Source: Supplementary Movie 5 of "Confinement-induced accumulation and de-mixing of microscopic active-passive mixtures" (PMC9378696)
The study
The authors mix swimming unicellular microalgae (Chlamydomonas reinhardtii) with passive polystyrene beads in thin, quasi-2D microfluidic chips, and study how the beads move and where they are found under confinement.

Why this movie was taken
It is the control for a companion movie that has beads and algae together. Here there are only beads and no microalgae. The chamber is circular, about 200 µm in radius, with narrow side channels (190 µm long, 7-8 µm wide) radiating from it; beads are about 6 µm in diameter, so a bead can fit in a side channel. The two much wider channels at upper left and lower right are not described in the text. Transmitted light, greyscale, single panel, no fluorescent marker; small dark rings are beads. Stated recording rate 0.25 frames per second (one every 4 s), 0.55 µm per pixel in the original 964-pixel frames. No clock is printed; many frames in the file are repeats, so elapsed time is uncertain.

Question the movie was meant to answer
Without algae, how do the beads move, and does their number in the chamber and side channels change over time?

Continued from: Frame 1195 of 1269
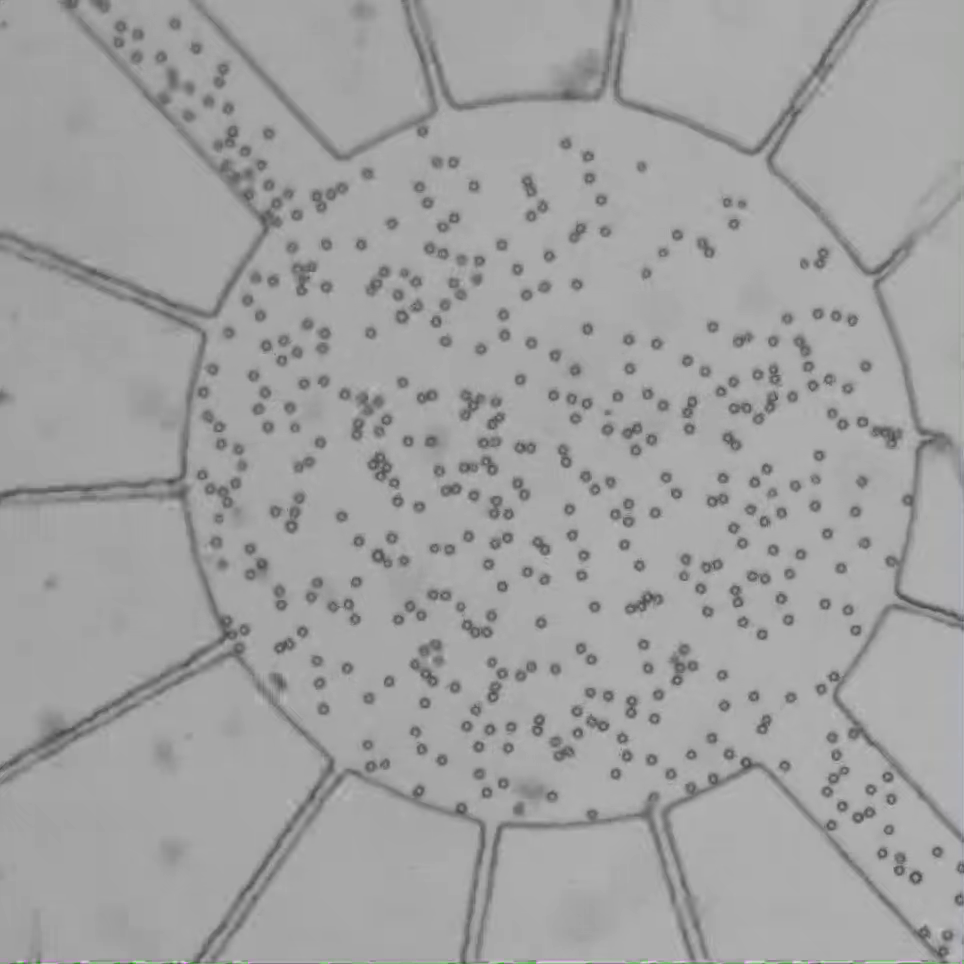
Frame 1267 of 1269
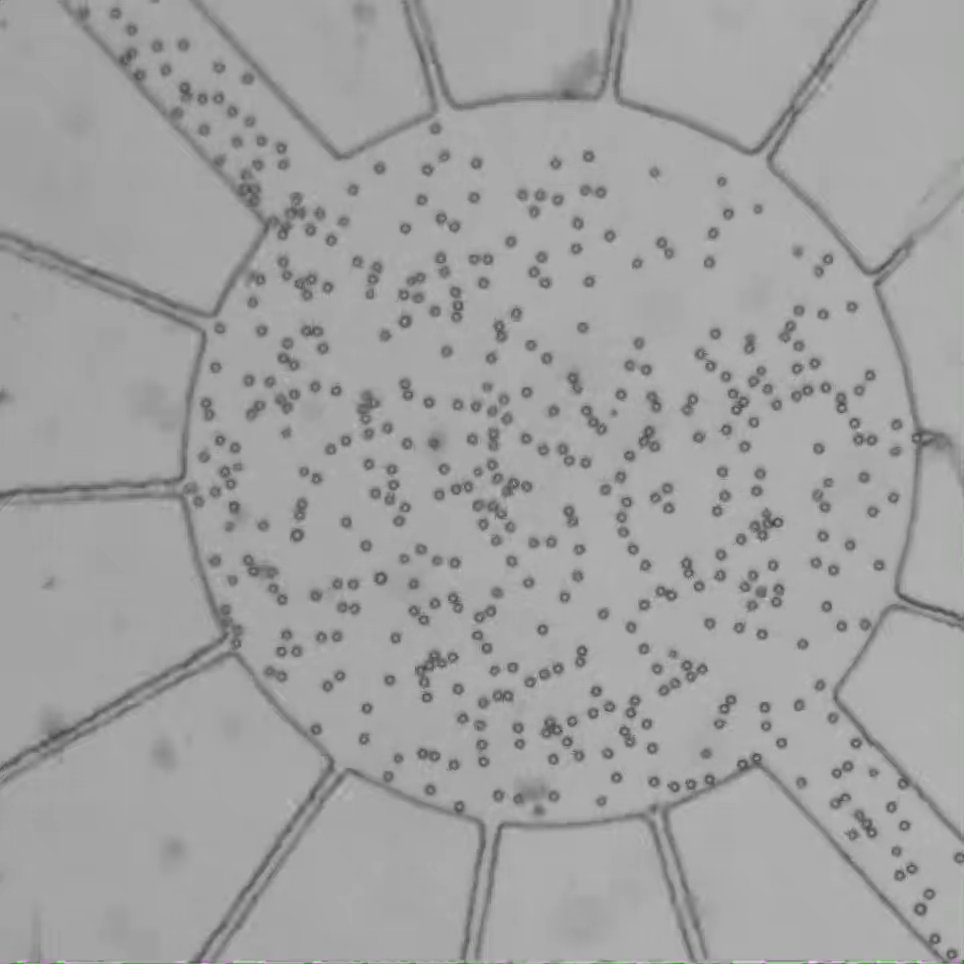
Chance motion ends the recording as it began, delivering beads to the narrow mouths without clearly loading the channels. At the left-hand mouth, the dark blur has cleared and beads show again at the edge of the opening and just outside it, so a visitor that probably lingered there for a large part of the movie never went on inside. At the right-hand mouth, the row pointing at the opening has dispersed, but one bead has advanced about 11 µm and now sits in the opening. That is near what diffusion allows, and the channel appears pinched just beyond it, so it says little about inflow. Others still lie beside the lower-left mouth.

The through-flow persists, with upper-left beads moving inward by roughly 10–16 µm and the darker lower-right bead outward by about 17 µm. In the chamber, a curved string has gathered in the right half, while the upper-right patch stays sparse.

Over at most about 84 minutes, the chamber kept about 410 beads, within about 2%, and the narrow channels stayed empty beyond their mouths. Two beads never moved and are stuck, but they are rare. Thermal motion and slow flow alone therefore do not noticeably redistribute beads here; any marked loss or loading with algae would need another driver, probably swimming.

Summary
The beads form a passive suspension with no swimming cells to stir it. Thermal agitation moves chamber beads in mixed directions, typically about 6 µm between notes, about 5 minutes apart if every frame is 4 s. In the wide channels, beads also share a direction: from the first interval they drift from the upper-left channel into the chamber and out through the lower-right one, about 16 µm per interval at first and then mostly 7–15 µm, or 0.03–0.06 µm per second. This is probably a residual, pressure-driven flow, since beads near both walls lag those in mid-channel. Chamber beads gathered into rows and strings that later loosened, which argues against strong adhesion; only two beads stayed fixed throughout. From about frame 150 (up to 10 minutes), beads repeatedly reached narrow mouths. One visit to the lowest mouth at frame 910 had reversed by frame 982. Another bead probably lingered in the left-hand opening from about frame 760 to 1255, seen mostly as a blur, and went no farther. At frame 1267 (at most 84 minutes), beads still filled the chamber and the narrow channels were empty beyond their mouths. Repeated frames make these times upper limits, but the diffusion seen would exceed the thermal limit if the true duration were much below about 40 minutes.

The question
Without algae, the beads wander by thermal motion on top of a slow through-flow. Their number in the chamber stays near 410, within about 2%, and no bead is seen more than a few micrometres into a narrow side channel. The visible part of the lower-right channel held about 20 beads for most of the movie and up to 27 around frames 1009–1080, as a group from the chamber passed out. Individual beads turn over, so a steady number does not mean a fixed population. The movie answers clearly that there is no marked loss or loading, though blurring hides detail at the mouths and elapsed time is uncertain. In the companion movie with algae, rows of beads fill several side channels by the end; this control cannot show how.

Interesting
First, beads reach narrow mouths, and one probably stayed in an opening for up to half an hour, but none goes on inside. Thermal motion without an inward push could explain this, so swimmers might load channels by supplying one. A subtle obstruction or unfavourable flow remains possible; the right-hand channel appears pinched near its mouth and should be left out of counts. I am moderately sure. Longer recordings, tracer particles, and live versus immobilised algae would test it.

Second, a slow directed flow crosses the chamber. I am fairly sure of the drift, less of its cause. A similar flow could bias bead counts in the companion experiment, although it is about a thousand times slower than *Chlamydomonas* swimming in comparable suspensions (PMC4992151). Equalising or reversing the pressure would test it.

Third, strings form and dissolve, while the upper-right region stays at about half the average bead density from start to end. Pairs 8–12 µm apart are only about 1.1–1.3 times as common as in random placement, so strings reflect mostly chance, with at most weak attraction; the patch may reflect slow mixing of an uneven loading. I am unsure. Changed salt or surfactant and repeated loadings would separate these. Algal stirring should fill the patch faster.

